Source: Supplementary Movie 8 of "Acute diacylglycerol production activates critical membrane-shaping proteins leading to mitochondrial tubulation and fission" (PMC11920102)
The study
The authors change the lipids of the outer mitochondrial membrane (OMM) in living cells and ask how mitochondrial shape and membrane-shaping proteins respond. Rapamycin links an FKBP-tagged bacterial enzyme, BcPI-PLC3A, to an FRB anchor on the OMM. The enzyme converts phosphatidylinositol to diacylglycerol.

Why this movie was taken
It follows endophilin B1 (EndoB1), a BAR-domain protein, in HEK293A cells without a Drp1 mutation or knock-out, given 100 nM rapamycin. Live confocal imaging at room temperature. Four panels: top left, enzyme (mRFP-FKBP-BcPI-PLC3A, gray); top right, OMM anchor (OMM-FRB-ECFP, magenta), which marks mitochondria; bottom left, full-length EndoB1-mEGFP (green); bottom right, overlay of OMM anchor and EndoB1. Labels give 0–10 min with rapamycin, 15 s per frame, 41 frames shown at 7 frames/s. Scale bar 10 µm. The file holds more distinct frames than 41; what the others show (perhaps other views) is not known.

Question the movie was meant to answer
Do the location of EndoB1 and the shape of the mitochondria change after rapamycin, and if so, when, where and for how long?

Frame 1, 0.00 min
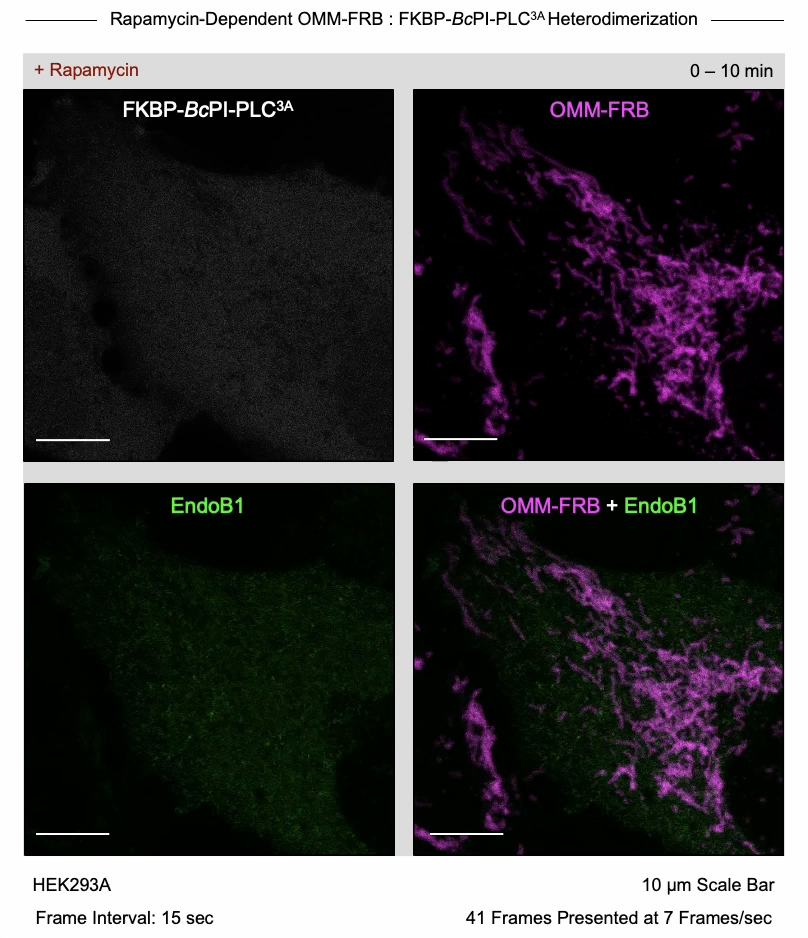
These HEK293A cells hold the recruitment system in its resting, unassembled state. The FRB anchor sits in the outer mitochondrial membrane, while the FKBP-tagged enzyme fills the cell and is weakly excluded where mitochondria lie, so rapamycin has not yet measurably bridged the two. Once it does, BcPI-PLC3A should cleave phosphatidylinositol in the membrane's cytosolic leaflet, leaving diacylglycerol, a small-headed, cone-shaped lipid that alters packing and curvature stress.

EndoB1 is a plausible reader of that change: in other work its N-BAR domain and amphipathic segments bind and tubulate membranes, and its loss disturbs mitochondrial shape (PMC11799418). Here it is mostly diffuse in the cytoplasm with faint fine speckles, without clear enrichment along mitochondria. It is absent from a rounded area at the cell's edge that the enzyme fills, probably the nucleus. The neighbouring cell has anchor and enzyme but little visible EndoB1; a very faint mitochondrial trace in its EndoB1 signal may be spill-over from the anchor.

The mitochondria are mainly slender, branched tubules, dense in the cell's interior and looser toward its extensions, with some short pieces, as expected when fission and fusion are balanced. Because Drp1 is intact, any later fragmentation could involve normal fission machinery as well as EndoB1.

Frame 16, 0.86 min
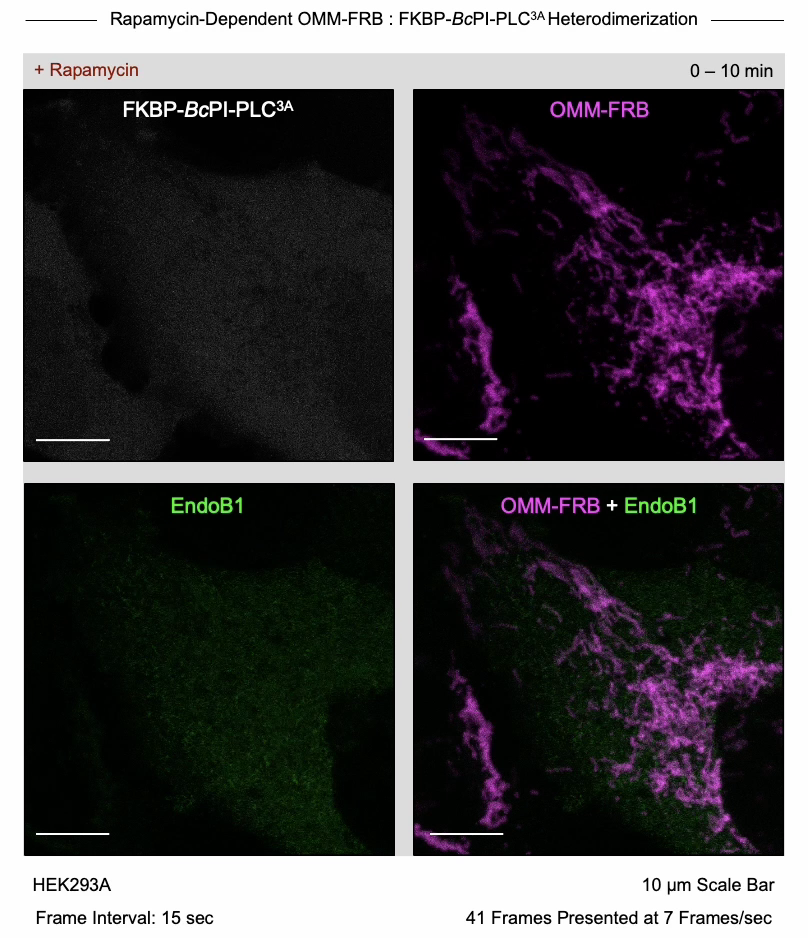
The system is still in its lag phase: through most of the first minute, too little BcPI-PLC3A has been bridged to the outer membrane to see. The enzyme remains evenly spread and traces no tubules, so rapamycin is probably still mixing into the medium, crossing the plasma membrane and forming FKBP–rapamycin–FRB complexes. A small bound fraction hidden under the cytosolic pool cannot be excluded.

EndoB1 likewise stays cytoplasmic, with no enrichment along mitochondria, as expected if its membrane binding depends on enzyme-driven lipid change. The rounded area lacking EndoB1 but containing enzyme is now more sharply outlined, which supports its being the nucleus; a slight focus shift could explain the clearer edge.

The mitochondria slide, bend and rearrange locally but remain mostly thin, branched tubules, without net fragmentation or swelling. This is probably ordinary cytoskeleton-based motility, and it provides the baseline against which later shape changes should be judged.

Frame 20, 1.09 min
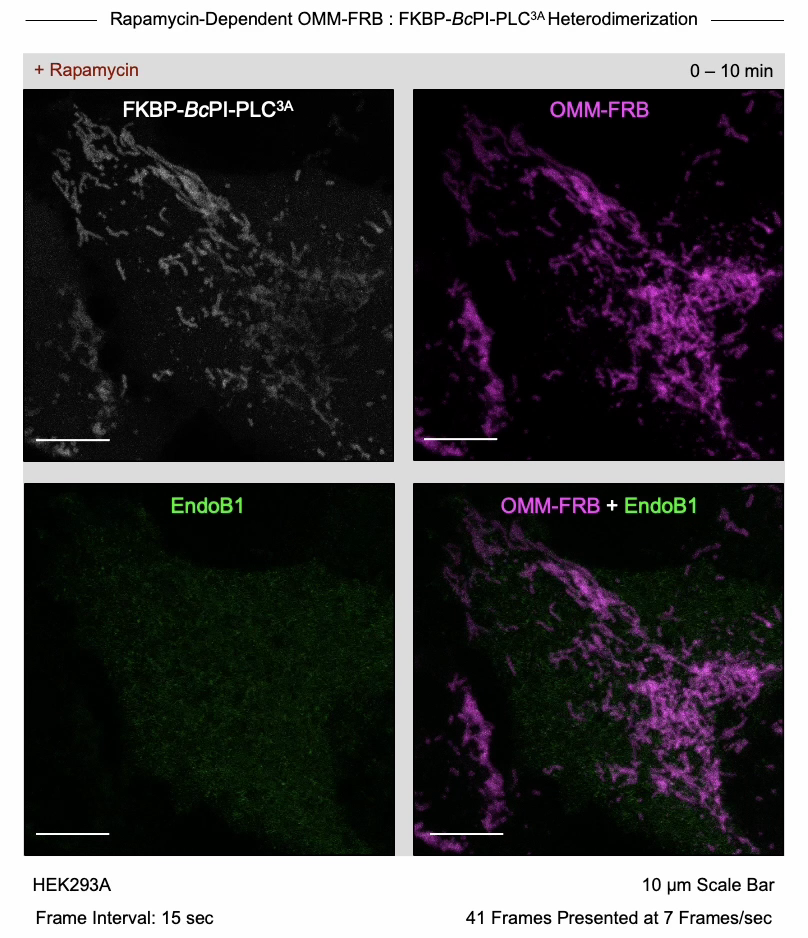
Rapamycin has now bridged enzyme and anchor, ending the lag. Within about one 15 s interval, BcPI-PLC3A goes from evenly spread to tracing mitochondrial tubules in both cells, while the cytosolic haze dims as the soluble pool is captured.

Loading is uneven. Isolated tubules and the bundle in the cell's extension carry strong enzyme signal, whereas the dense interior network, richest in anchor, carries less. Probably the interior's many anchors are competing for a limited local supply of enzyme that must diffuse in, while sparse mitochondria draw on more cytosol each; earlier arrival of rapamycin at the thin edges could also contribute. The neighbouring cell keeps more haze, so its capture seems less complete.

EndoB1 remains cytoplasmic, with no mitochondrial enrichment, and the mitochondria are still mainly thin tubules. Enzyme arrival therefore precedes any visible EndoB1 response, as expected if diacylglycerol must first accumulate, though this movie does not report the lipid itself.

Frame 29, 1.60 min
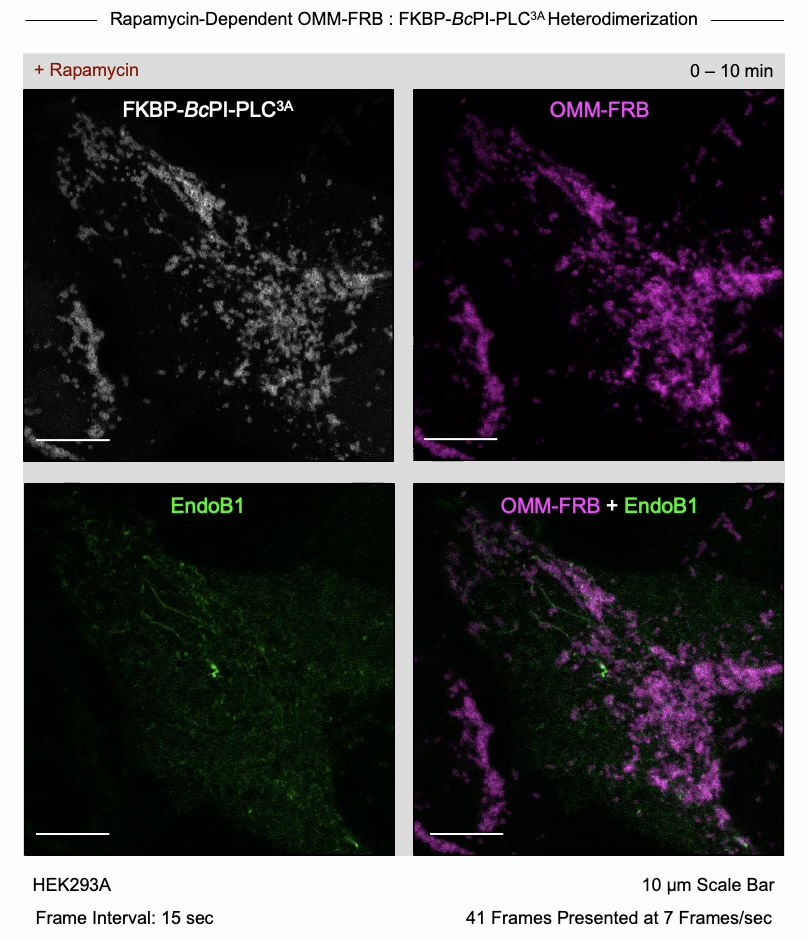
The enzyme-loaded mitochondria are now losing their tubular form, and EndoB1 is starting to gather on membranes. BcPI-PLC3A fills the dense interior network that lagged before, and the cytosolic haze nearly disappears. Tubules first shorten, then become mostly rounded bodies, many outlined as small rings, as expected for enzyme on the surface of wider organelles. Diacylglycerol probably upsets outer-membrane curvature and tension, with Drp1 possibly assisting. True scission is unproven, since thin connections may persist.

EndoB1 changes visibly later: after only hints of lines, it marks slender threads, roughly 7–12 µm long, in the cell's extension and a few bright puncta. Most remains cytoplasmic. The threads carry faint BcPI-PLC3A along their own path, about a tenth of the mitochondrial level, and still fainter anchor. This favours narrow tubules drawn from the outer membrane, which a BAR protein could stabilise; another organelle is less likely but not excluded.

Mitochondria also round up in the neighbouring EndoB1-poor cell, so abundant tagged EndoB1 seems unnecessary, though endogenous protein could act. Mitochondria with almost no enzyme, beyond the main cell's upper edge, stay elongated, which favours a local enzyme effect over rapamycin alone.

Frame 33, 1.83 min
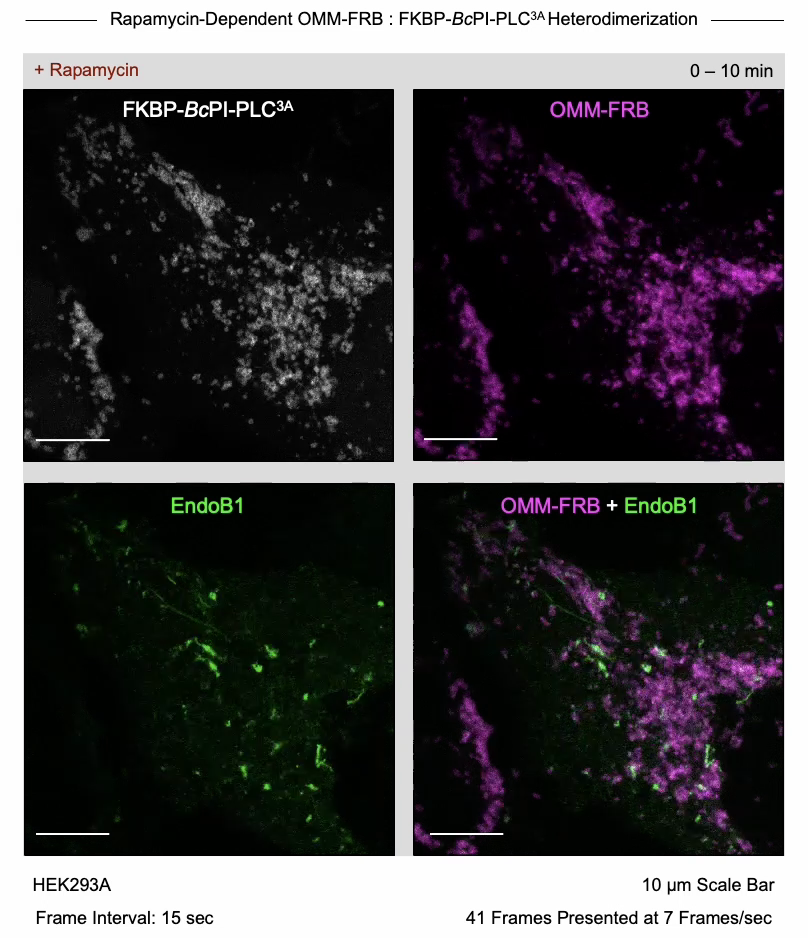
EndoB1 now assembles abruptly: within one 15 s step, the few puncta and threads become dozens of bright foci and short rods throughout the main cell, while its cytoplasmic haze dims. A soluble pool is therefore probably condensing onto membrane, and the speed suggests cooperative assembly, as known for BAR-domain scaffolds, once the lipid change passes a threshold.

EndoB1 binds selectively. BcPI-PLC3A outlines nearly every mitochondrion, yet EndoB1 takes only scattered sites, many beside or partly overlapping rounded mitochondria, and some rods carry little anchor. Diacylglycerol alone may not set the site; local curvature or packing defects could nucleate assembly, perhaps on narrow outgrowths. Contact with another organelle remains possible. One thread in the extension persists, while others fade as brighter pieces appear near their inner ends, perhaps by retraction or breakage.

The mitochondria continue rounding into clearer enzyme-lined rings. Because this began before widespread clustering, large EndoB1 assemblies are unlikely to have started it, and may instead respond to the altered membrane.

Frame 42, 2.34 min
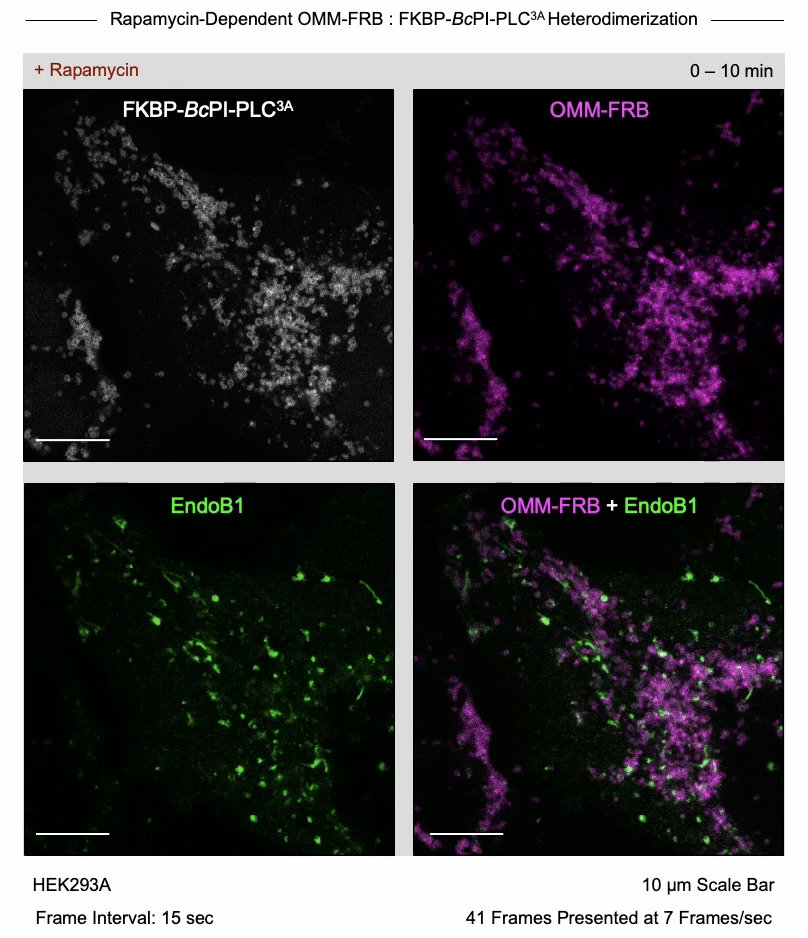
EndoB1 assembly is still spreading, now mainly through the appearance of new sites and in a second cell. Over two 15 s steps, foci first appear along the main cell's upper margin and in the extension, together with a curved rod that persists. Many smaller foci then populate the interior among the mitochondria. The cytoplasmic haze thins further, consistent with continued draw on a soluble pool, and the long thread in the extension gives way to shorter pieces, by breakage, retraction or movement out of focus.

The neighbouring cell, with little tagged EndoB1, now forms a few faint foci at its own enzyme-bearing mitochondria. The response is therefore not peculiar to the cell expressing most EndoB1, though it comes slightly later there.

About three quarters of the main cell's foci lie on enzyme-bearing membrane, and even isolated marginal ones hold clear enzyme and anchor. EndoB1 is thus probably gathering on small mitochondria or patches of outer membrane, but usually as compact spots rather than full coats; one near the extension's bundle looks ring-like.

BcPI-PLC3A now outlines mostly separate-looking, small rounded mitochondria, so the shape change is well advanced and not reversing. Mitochondria with little enzyme beyond the upper edge remain elongated, again favouring a local effect of the enzyme.

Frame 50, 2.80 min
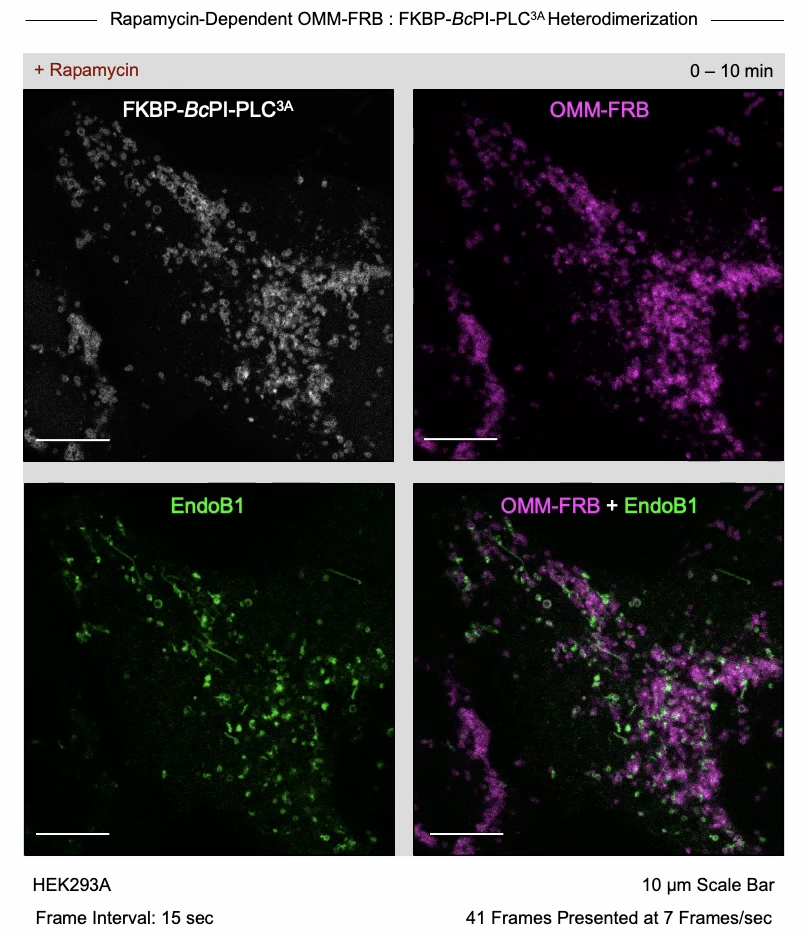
EndoB1 is now redistributing from compact clusters onto more extended membrane surfaces. Over two 15 s steps, many blocky foci give way to smaller, more numerous spots, arcs and small rings, and several bright clusters along the upper margin fade or leave the focal plane. Some rings coincide with anchor-positive rounded bodies, so EndoB1 probably wraps part or all of certain mitochondria. This strengthens the case for outer-membrane binding, though most mitochondria still lack a full coat.

EndoB1 also marks long threads. One, about 8 µm long, appears in the first step between the extension's bundle and the interior network, then looks shorter, while the curved marginal rod straightens and dims. Such flexible, short-lived threads fit thin membrane tubules under tension, possibly drawn out by motors. The marginal rod carries faint BcPI-PLC3A but almost no detectable anchor, so it is probably enzyme-bearing membrane, though its continuity with a mitochondrion is unproven.

BcPI-PLC3A still lines rounded mitochondria, some with wider, clearer lumens, and nothing suggests recovery.

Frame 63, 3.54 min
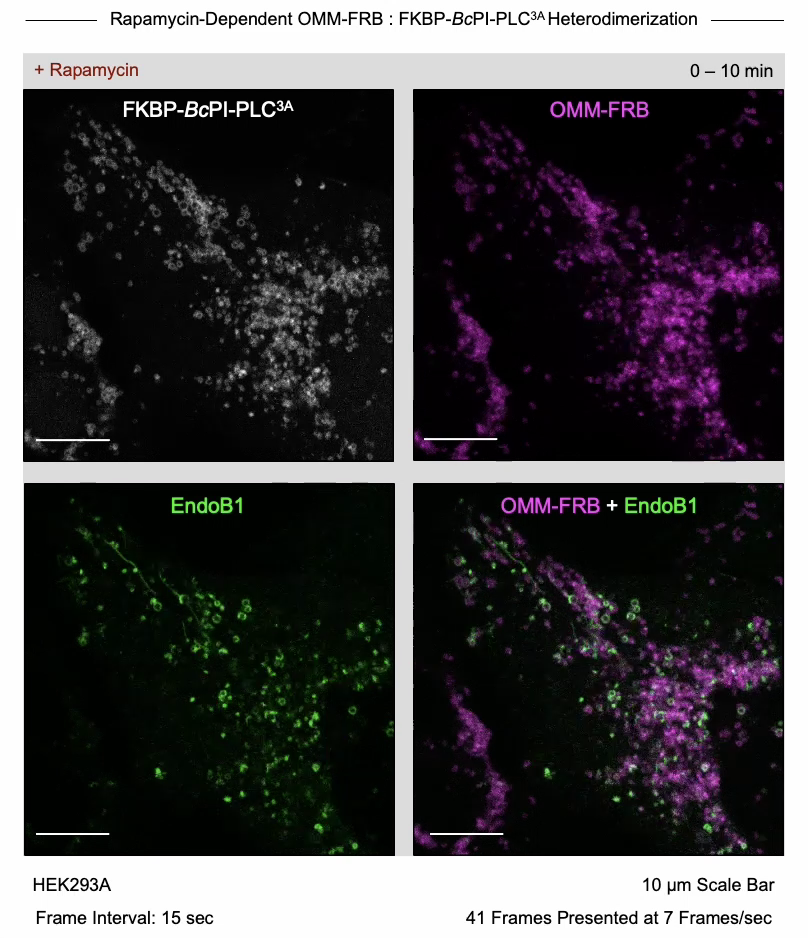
EndoB1 is moving further from rods and threads onto the surfaces of rounded mitochondria. Between the extension and the interior, and along the extension's margin, EndoB1 increasingly forms rings and crescents, several matching enzyme-lined, anchor-positive bodies. Many rings are uneven, with a brighter patch on one side, so EndoB1 probably still gathers in local domains as it spreads. Most mitochondria in the dense interior carry only a spot or no visible EndoB1, despite bound enzyme, so coating remains selective.

The threads turn over at different rates. The one joining the extension's bundle to the interior disappears early, and the straight marginal rod fades over several frames, whereas long threads inside the extension persist or re-form. Thin tubules may be collapsing back into rounded bodies and handing over their EndoB1, but no such transfer is resolved, and drift out of focus could remove some.

BcPI-PLC3A stays on rounded mitochondria, with neither enzyme release nor return to tubules, so the altered state is sustained.

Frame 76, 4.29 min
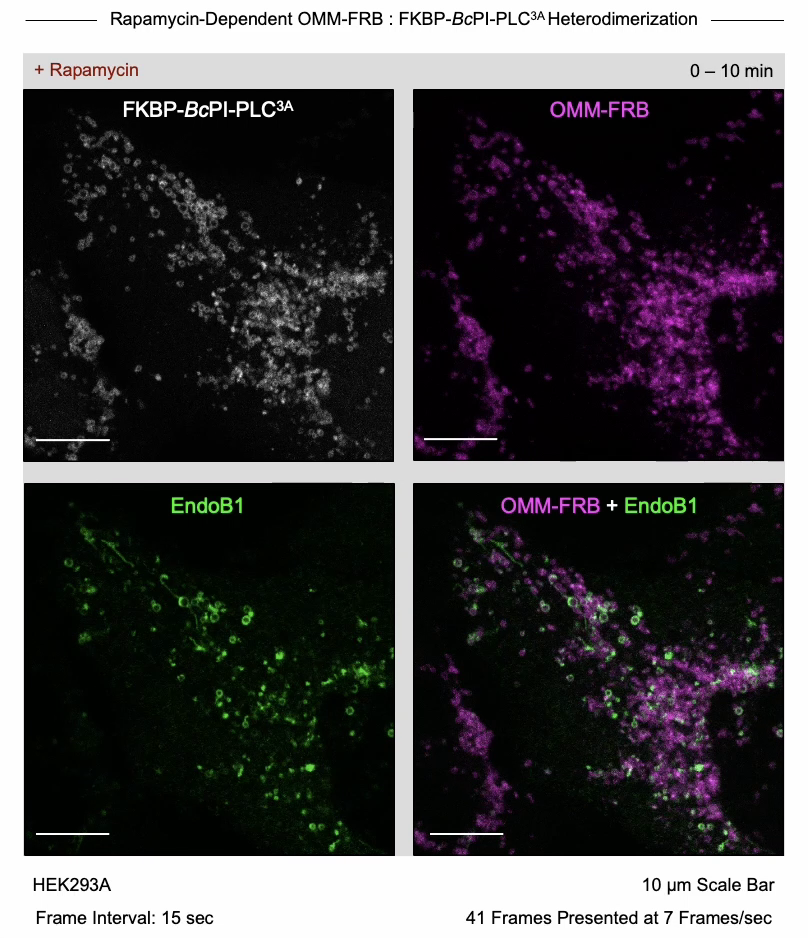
EndoB1 is now reshuffling among membrane sites more than spreading over the network. In the extension's bundle, it keeps clear rings and crescents on rounded, anchor-positive mitochondria, and several persist while changing position or brightness, so these coats probably last longer than the compact foci. An isolated cluster away from the dense network fades over successive steps and is gone by the end. Meanwhile, EndoB1 brightens along the side arm of the interior network, where it was sparser before. Local disassembly and re-binding would explain this, although mitochondrial movement or focus drift could contribute.

The thread near the extension's tip persists but bends, whereas those nearer the bundle shorten or fade. Its longer life suggests that some tubules remain stabilised or under tension; their mitochondrial origin is still unproven.

Most interior mitochondria still lack a full EndoB1 coat despite bound BcPI-PLC3A, and they remain rounded. The shape change has therefore reached a plateau while EndoB1 stays dynamic, so rearranging its assemblies neither restores tubules nor visibly drives further rounding.

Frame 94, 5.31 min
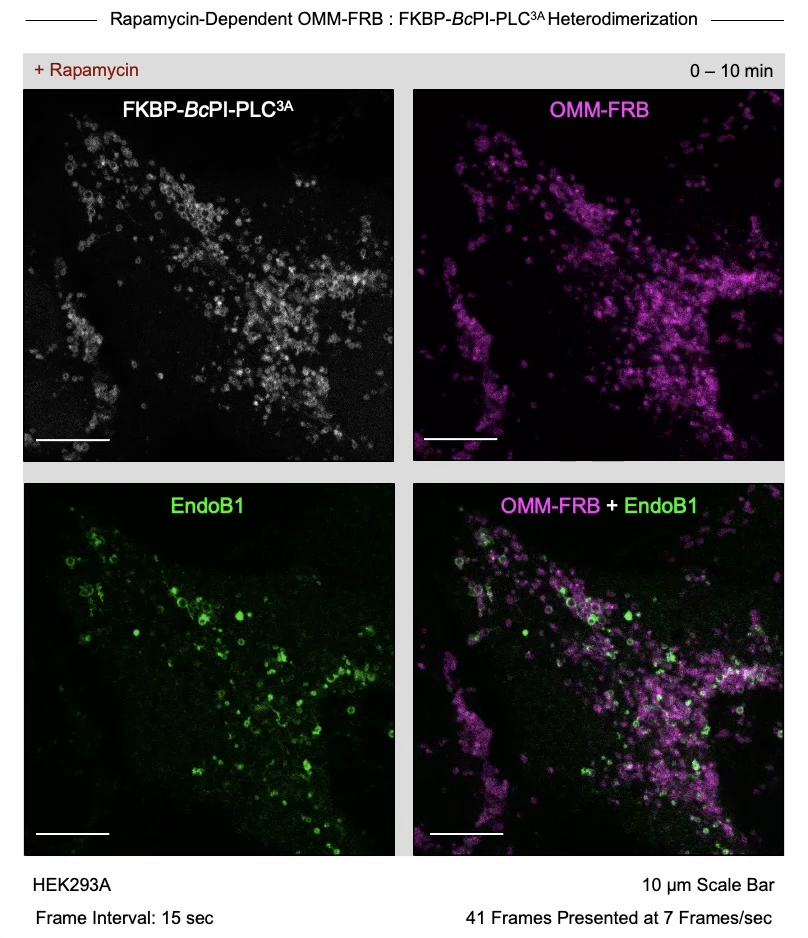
EndoB1 is now trading old threads for compact assemblies and for new threads elsewhere, while part of its ring-like coating persists. The thread near the extension's tip fades over the first few steps and is gone by the end, leaving rings and short arcs there. Its tubule may have retracted, broken or shed EndoB1, though loss from focus is possible. Late in the interval fine threads a few micrometres long appear inside the dense interior network, and one is still present at the end. Tubule formation has therefore shifted rather than stopped.

Along the upper margin, a clear EndoB1 ring gives way to one or two bright foci. Its coat may have contracted or clustered, unless the ring left focus as foci arrived. Another focus persists near the extension over several steps. Both sit on spots rich in enzyme and anchor, so they are probably small mitochondria densely covered with EndoB1. This weakens my suggestion that coats generally outlast foci; rings in the extension's bundle do persist, but so can compact assemblies.

BcPI-PLC3A lines wide, closely packed rounded mitochondria in that bundle, many with little EndoB1. The swollen shape therefore does not appear to need a continuous coat of tagged EndoB1, and neither cell shows tubules recovering.

